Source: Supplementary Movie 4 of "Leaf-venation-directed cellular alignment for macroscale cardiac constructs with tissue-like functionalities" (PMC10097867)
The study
The authors seed heart muscle cells in fibrin hydrogel into branching microchannels moulded in PDMS silicone from a leaf-vein pattern, with one primary channel and many narrower branch channels. In the test tissues, the PDMS is coated with Pluronic F-127 so that cells and gel do not stick to it. Controls use the same channels, plasma-treated but without this coating. They compare the structure and activity of the two.

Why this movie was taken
It shows a control tissue of neonatal rat cardiomyocytes after 5 days of culture, in the branch-channel region. Companion movies show the control primary channel and both regions of the coated tissues. Cells are loaded with Fluo-8 AM, a calcium dye (green, brighter when calcium rises). It is a single fluorescence view; the methods give camera sampling at 50 Hz, but no clock is printed and the playback speed is not stated. Many frames in the file are repeats. Scale bar 400 µm.

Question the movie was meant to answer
Does calcium change over time in the cells of the control branch channels, and how do changes in different places relate to each other in timing?

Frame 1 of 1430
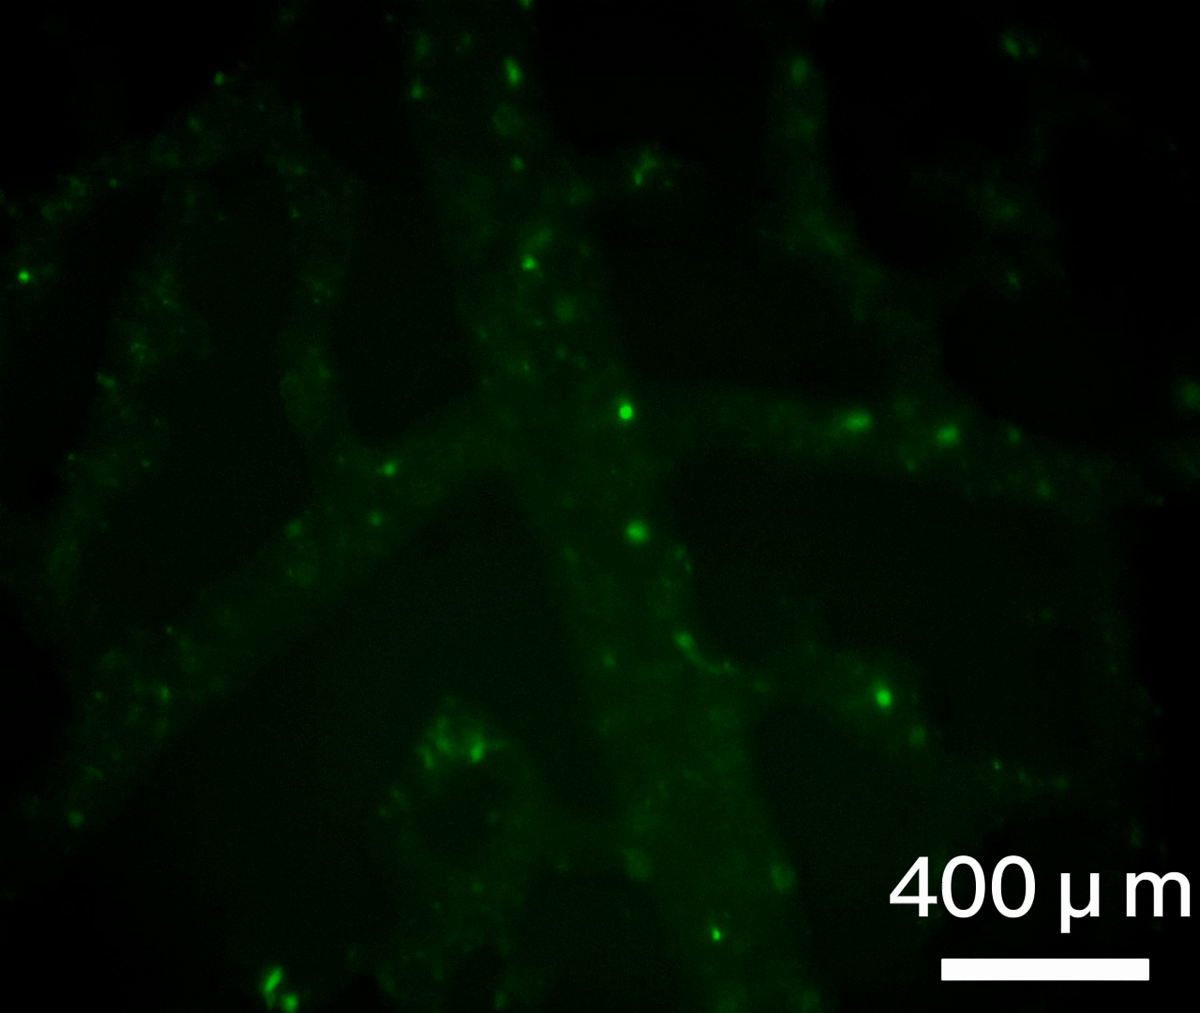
Neonatal rat cardiomyocytes, five days after seeding in fibrin, fill a network of branch channels whose uncoated walls let cells and gel adhere. In heart muscle generally, an action potential opens L-type calcium channels, the entering calcium releases more from the sarcoplasmic reticulum through ryanodine receptors, and the cell contracts. SERCA and sodium-calcium exchange then clear the calcium. Gap junctions pass the depolarization to neighbours, so a well-coupled tissue should brighten almost together or as a fast wave, whereas poorly joined cells would flash on their own schedules. Fluo-8 will show which occurs here, and whether activity crosses the branch junctions.

In this frame most of the tissue has weak Fluo-8 signal, a dim haze tracing the branches, consistent with cells between beats, although a single frame cannot establish that. Scattered, mostly rounded cells are much brighter, and one at a channel margin extends a thin process along the wall, suggesting attachment there. The bright cells could be caught in a transient, or be calcium-overloaded, dying or simply loaded with more dye; only change over time can separate these. No continuous, aligned muscle bundle is evident, but calcium dye does not reveal myofibrils or junctions, so coupling remains untested.

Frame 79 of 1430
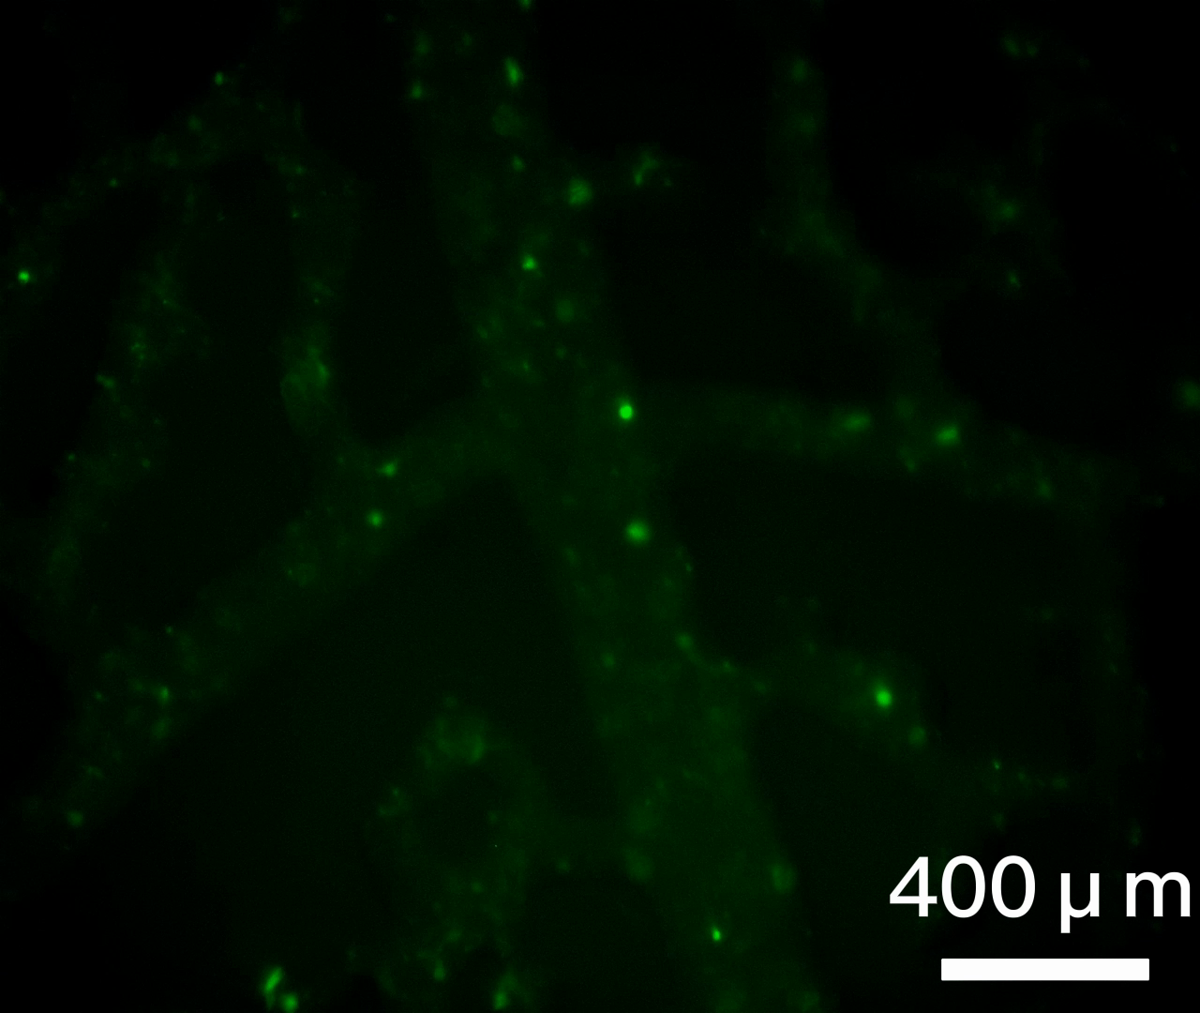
Cells in the control branches are cycling calcium, but in separate local groups rather than as one tissue. A cluster on the looped branch starts high in Fluo-8, peaks and then fades, as does the wall-hugging cell with the thin process, fitting SERCA and sodium-calcium exchange clearing calcium after release. Before the interval is half over, cells across the lower-right branch flash together and clear. A previously dim cell at the mouth of a side branch then lights up, and by the end so do a patch in a narrow left-hand branch and a cell in the oblique branch it joins.

One group spans a junction: cells in the right-hand branch and in the branch joining it from above, up to roughly 700 µm apart, fall, rise and fall again together. Excitation may therefore cross that junction, although one shared beat could be chance. No wave crosses the wide central channel.

The staggered timing elsewhere suggests islands paced by their own spontaneous activity, with weak gap-junction coupling between them, though coupling is not measured here. Several bright round cells, notably two along the central channel, barely change; they are probably calcium-overloaded, dying or heavily dye-loaded, but two bright cells in the right-hand branch do cycle.

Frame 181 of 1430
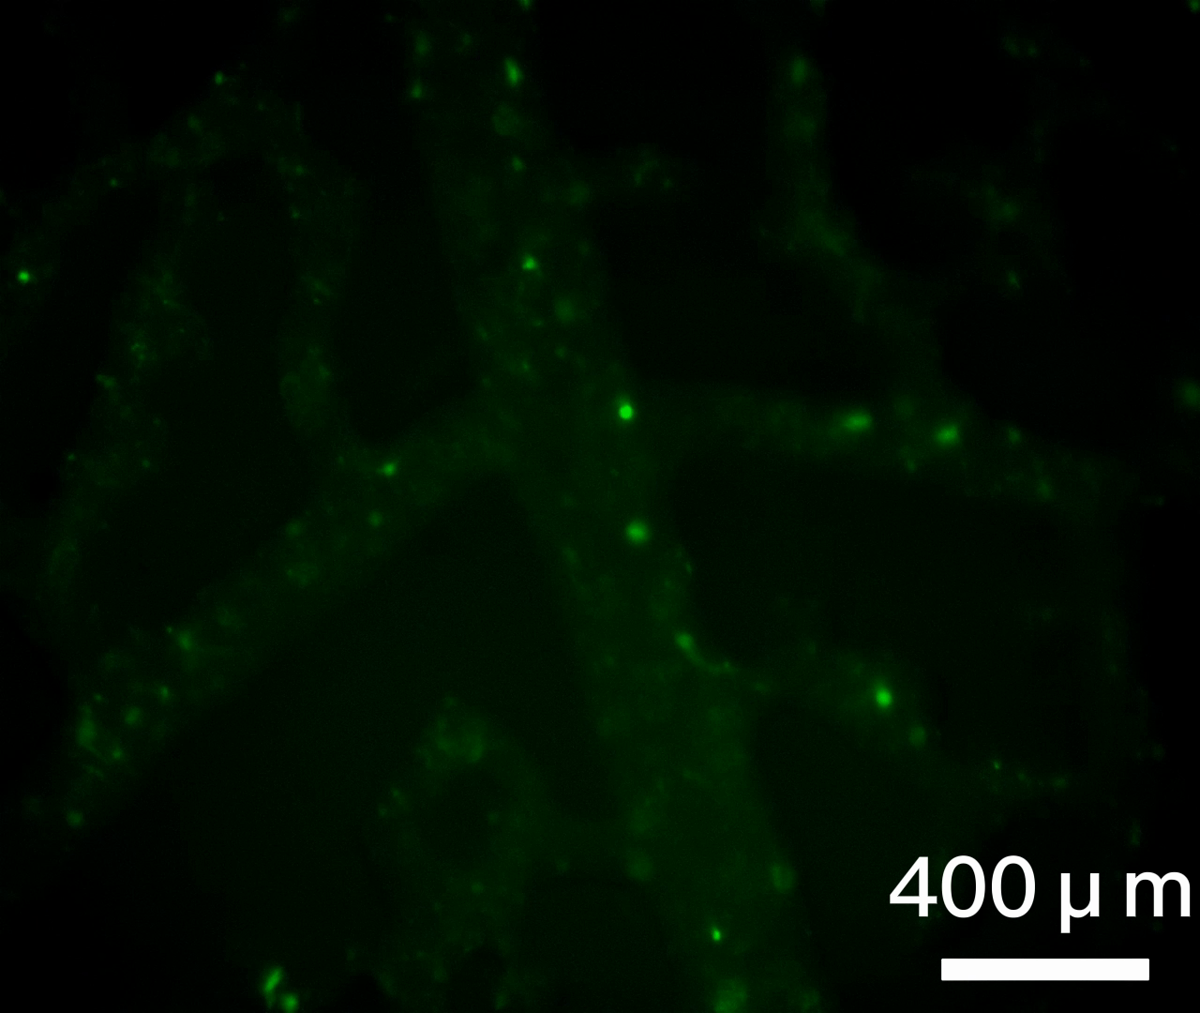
The control branches keep firing as local groups, and activity now clearly recurs. Cells in the right-hand branch and the branch joining it from above beat together three times, at nearly even intervals of six to seven images and within about an image of one another. Such repeated locking over roughly 700 µm makes coupling across that junction likely, while a bright neighbour between them keeps its own timing.

The patch in the narrow left-hand branch peaks early and then empties its calcium, the side-branch cell fades too, and the oblique-branch cell that lit with the patch declines more slowly. As the patch falls, another cell farther down the oblique branch rises modestly. Near the end, mid-branch cells and then a group at the branch's far end light up, within one or two images of each other.

The patch-to-far-end delay spans many distinct images. At 50 Hz sampling or slower, that is far below the roughly 27 cm/s reported for neonatal rat myocyte monolayers [PMC3564921], so independent pacing or poor, delayed coupling is likelier than a wave. The wall-hugging cell and its process fire twice, early and near the end, probably driven by the cell's own pacemaking.

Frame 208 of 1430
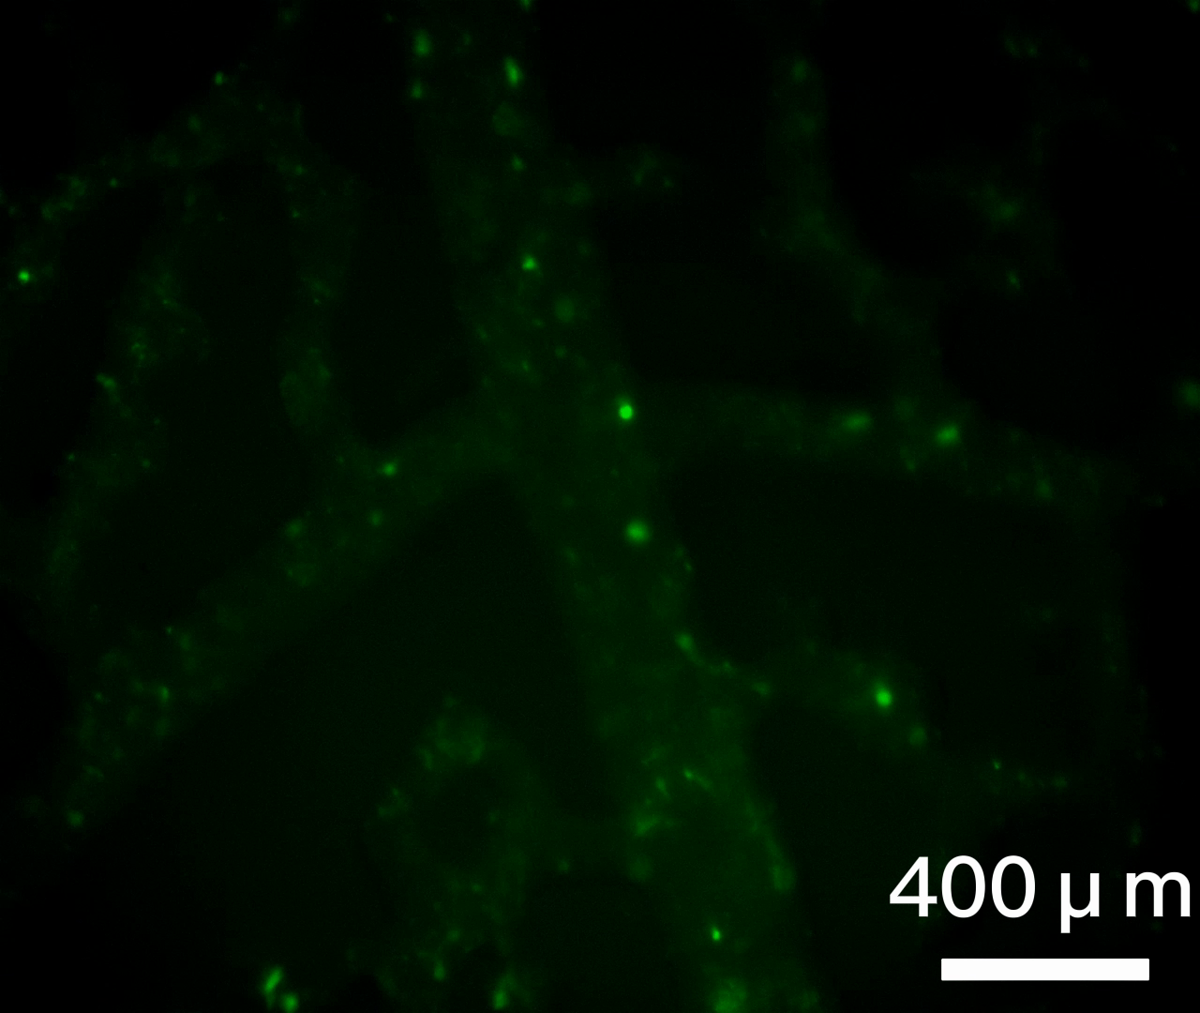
A new island of cardiomyocytes fires in the lower part of the wide central channel, and this one engages many cells at nearly the same time. Slender, elongated cells there, dim at the start, begin to rise faintly around mid-interval. They then brighten together along both margins and partway across the channel, over roughly 300 µm. Such a shared rise suggests local gap-junction coupling among spread cells, though mechanical pull through the adherent gel or a common trigger could also align them.

The upper central channel does not follow as a group, so the excitation probably stops where coupling fails. Meanwhile the group at the far end of the oblique branch clears its calcium, and the right-branch cells fall together after their last shared beat. The cell at the side-branch mouth stays low. Late in the interval, a cluster in the distant upper-left branch and a group around the lower part of the looped branch also rise. With dim tissue between them and the central group, coincident independent pacing is at least as likely as conduction. The bright round cells along the central channel remain steady.

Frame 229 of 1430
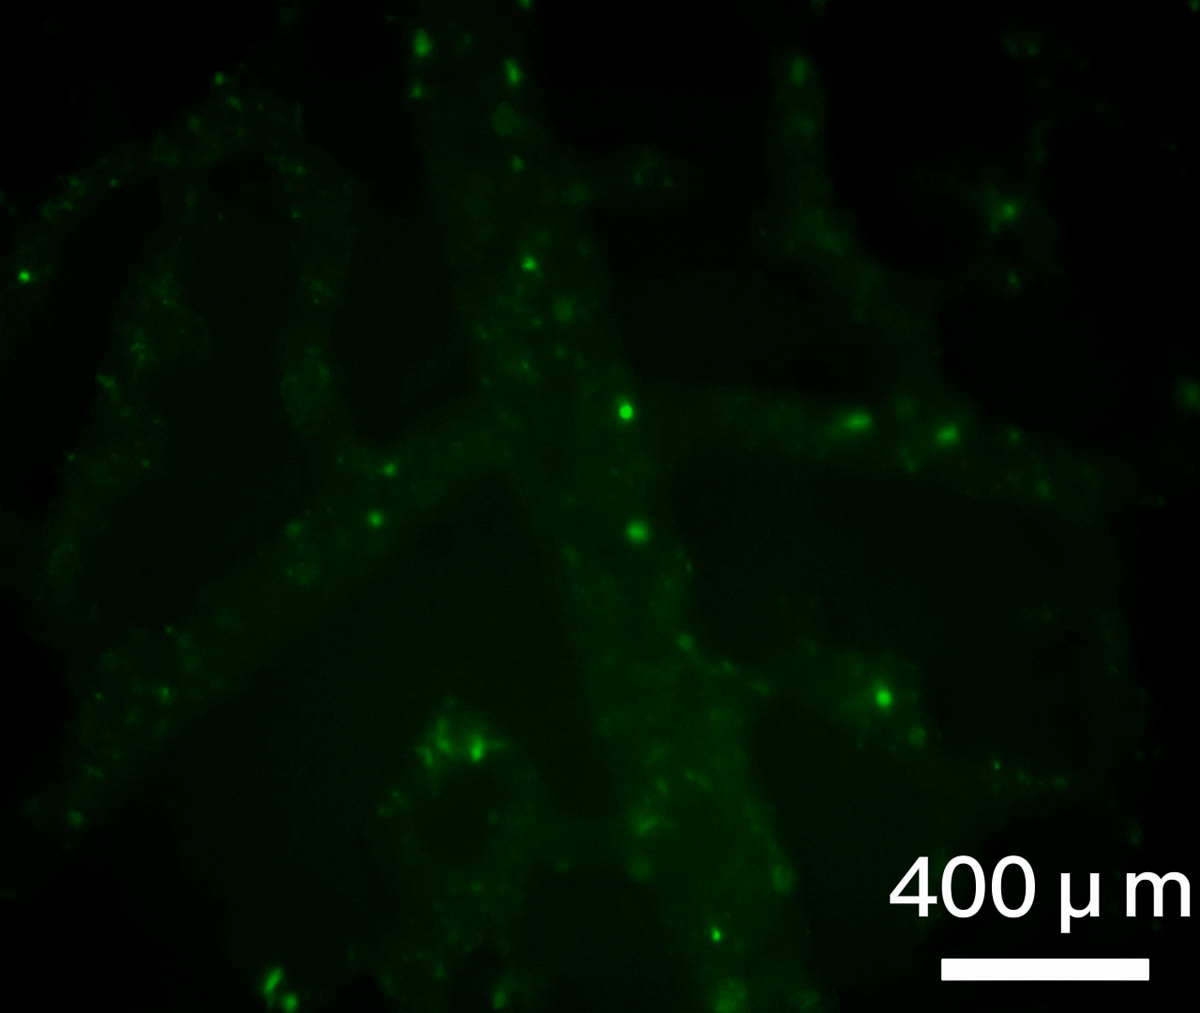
The cardiomyocyte cluster at the top of the looped branch fires again, so recurrent firing now extends to a whole island. Its Fluo-8 was high at the start of the movie and then fell. Now several of its cells begin to rise together, intensify further and remain high, consistent with local coupling or a shared pacemaker.

Meanwhile the lower central group and the wall-hugging cell dim gradually, as expected while SERCA and sodium-calcium exchange clear calcium; the cell at the side-branch mouth stays quiet. The loop therefore rises as the central group recovers. Delayed spread through the short connecting channel is possible, but cells there stay dim and the lower part of the loop, which fired earlier with the central group, is now falling, so independent pacing is likelier.

Around the same time, one cell in the upper oblique branch brightens while its neighbours barely change. The right-hand branch and the branch joining it from above beat together once more, keeping their shared rhythm, and a cell in the upper-right branches also fires. Activity in the control branches remains patchy, with some neighbouring branches synchronous but separate islands out of phase.

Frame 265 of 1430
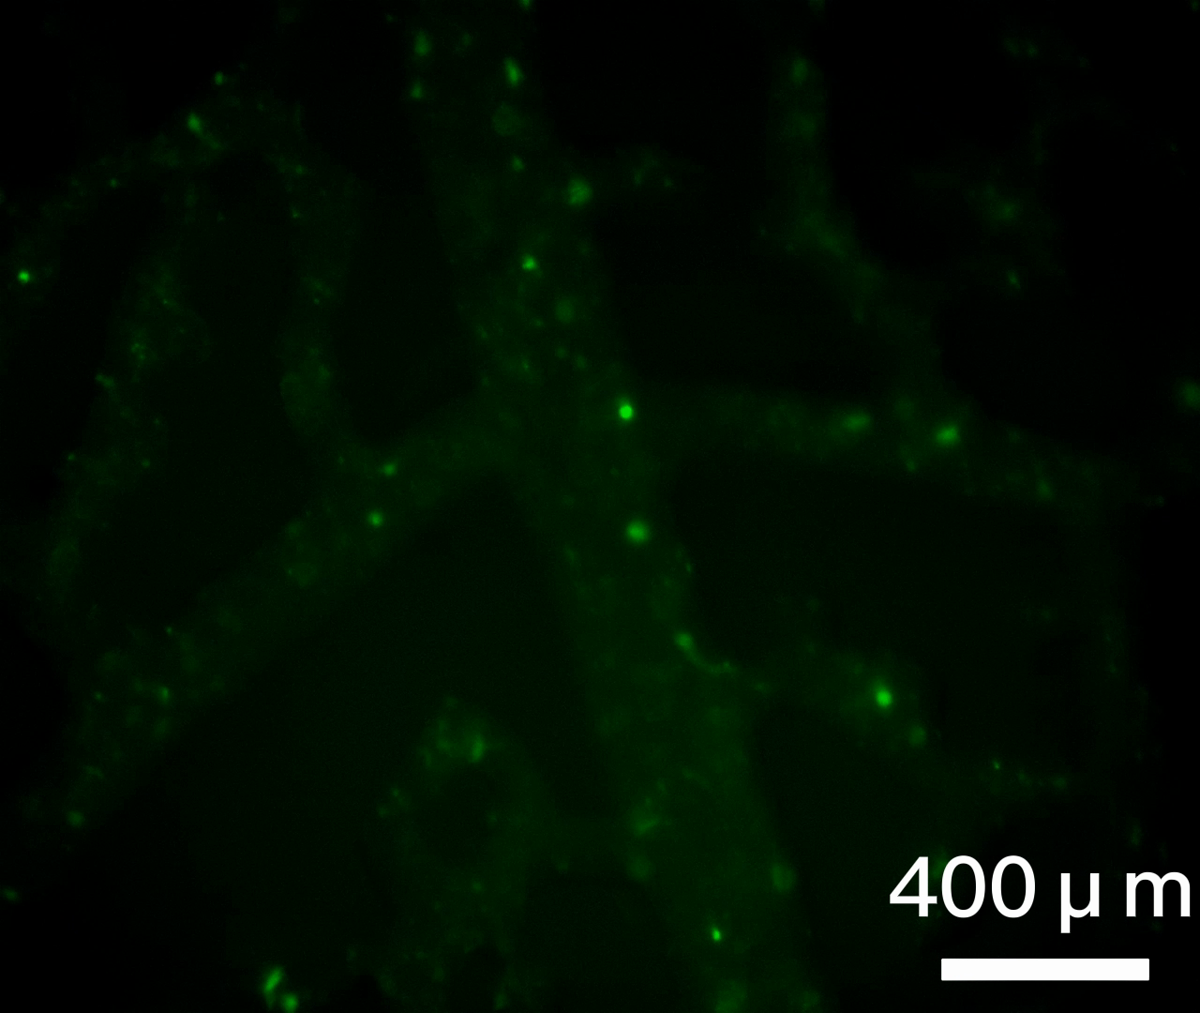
The wall-hugging cell fires a third time. Its Fluo-8 stays low for most of the interval, then its body and process brighten together at the end. Earlier declines took many images, so this fits quick calcium release followed by slower clearance, and recurrence now looks like genuine repeated firing.

Earlier, cells across the lower-right branch flash together for a second time and are clearing before the wall-hugging cell rises, so its process did not trigger this beat promptly.

The cell at the side-branch mouth enters its second transient, rising around mid-interval and staying high, well before the wall-hugging cell. The two are almost 900 µm apart with dim tissue between them, so separate pacing is likelier than conduction. A cell in the distant upper-left branch brightens shortly after the side-branch cell, again without its neighbours.

Meanwhile the looped-branch cluster clears its calcium, its cells fading together as they rose. The lower central group, which fired soon after the wall-hugging cell last time, stays low now; that earlier overlap was therefore probably coincidence, or coupling that does not succeed on every beat.

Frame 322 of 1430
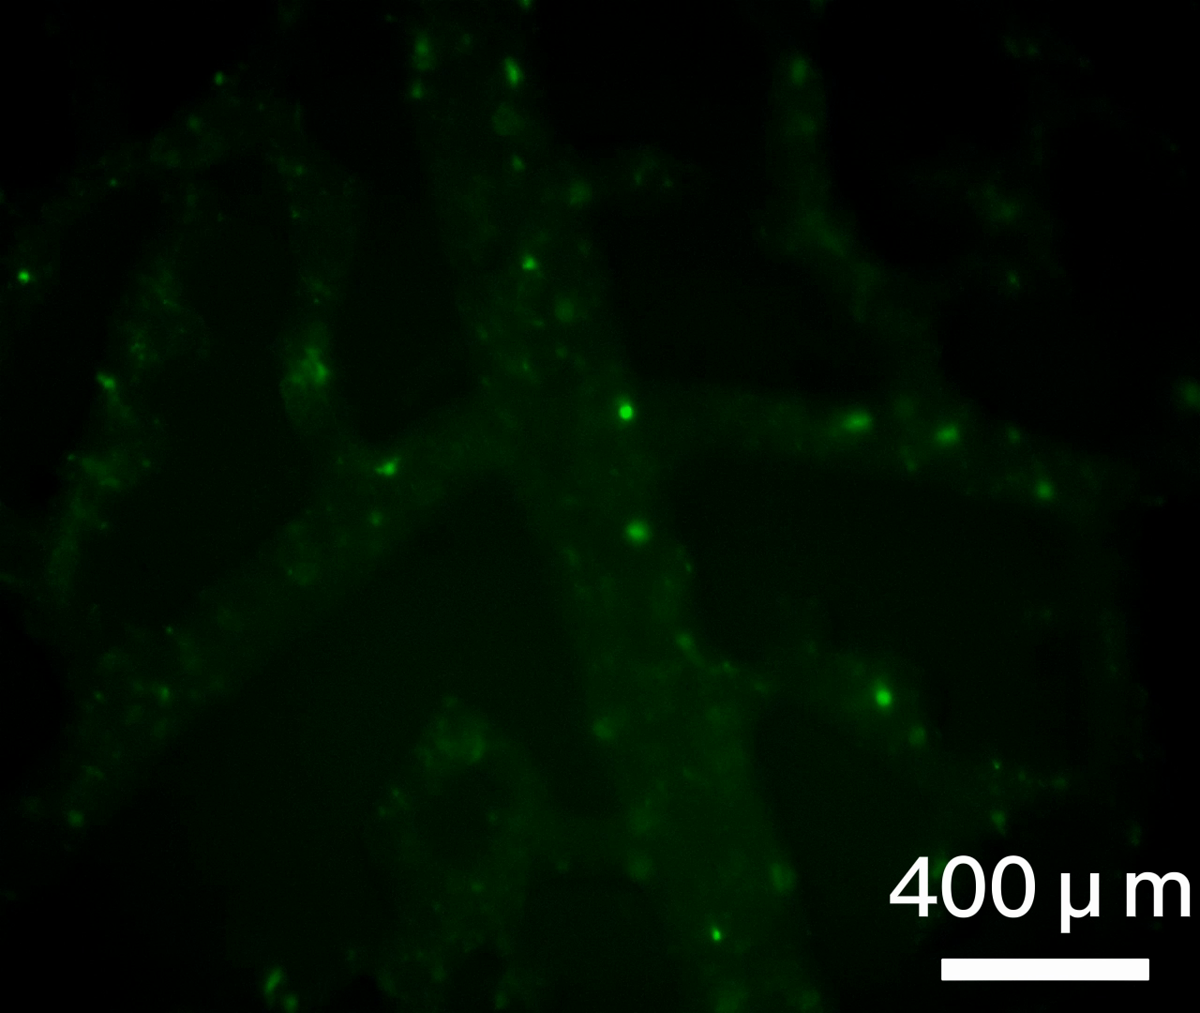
The narrow left-hand branch fires again, and the cell near its junction with the oblique branch, apparently its earlier partner, fires with it. The patch's Fluo-8 climbs in the second half of the interval, peaks, and is just starting to fall when the partner reaches its brightest. A second pairing makes chance less likely and suggests a local connection across this branch junction, perhaps gap junctions through dim intervening cells, though similar pacing rates or mechanical pull remain possible. The neighbouring oblique-branch cell instead loses calcium throughout, so any coupling is selective even among close neighbours.

At the end, many cells along roughly 400 µm of the outer-left branch brighten together, revealing another multicellular island. The arch joining it to the narrow branch shows no wave, so their close timing does not establish conduction. A cell in the right-hand branch rises earlier and stays high, while the wall-hugging, side-branch and upper-left cells recover: still no tissue-wide beat.

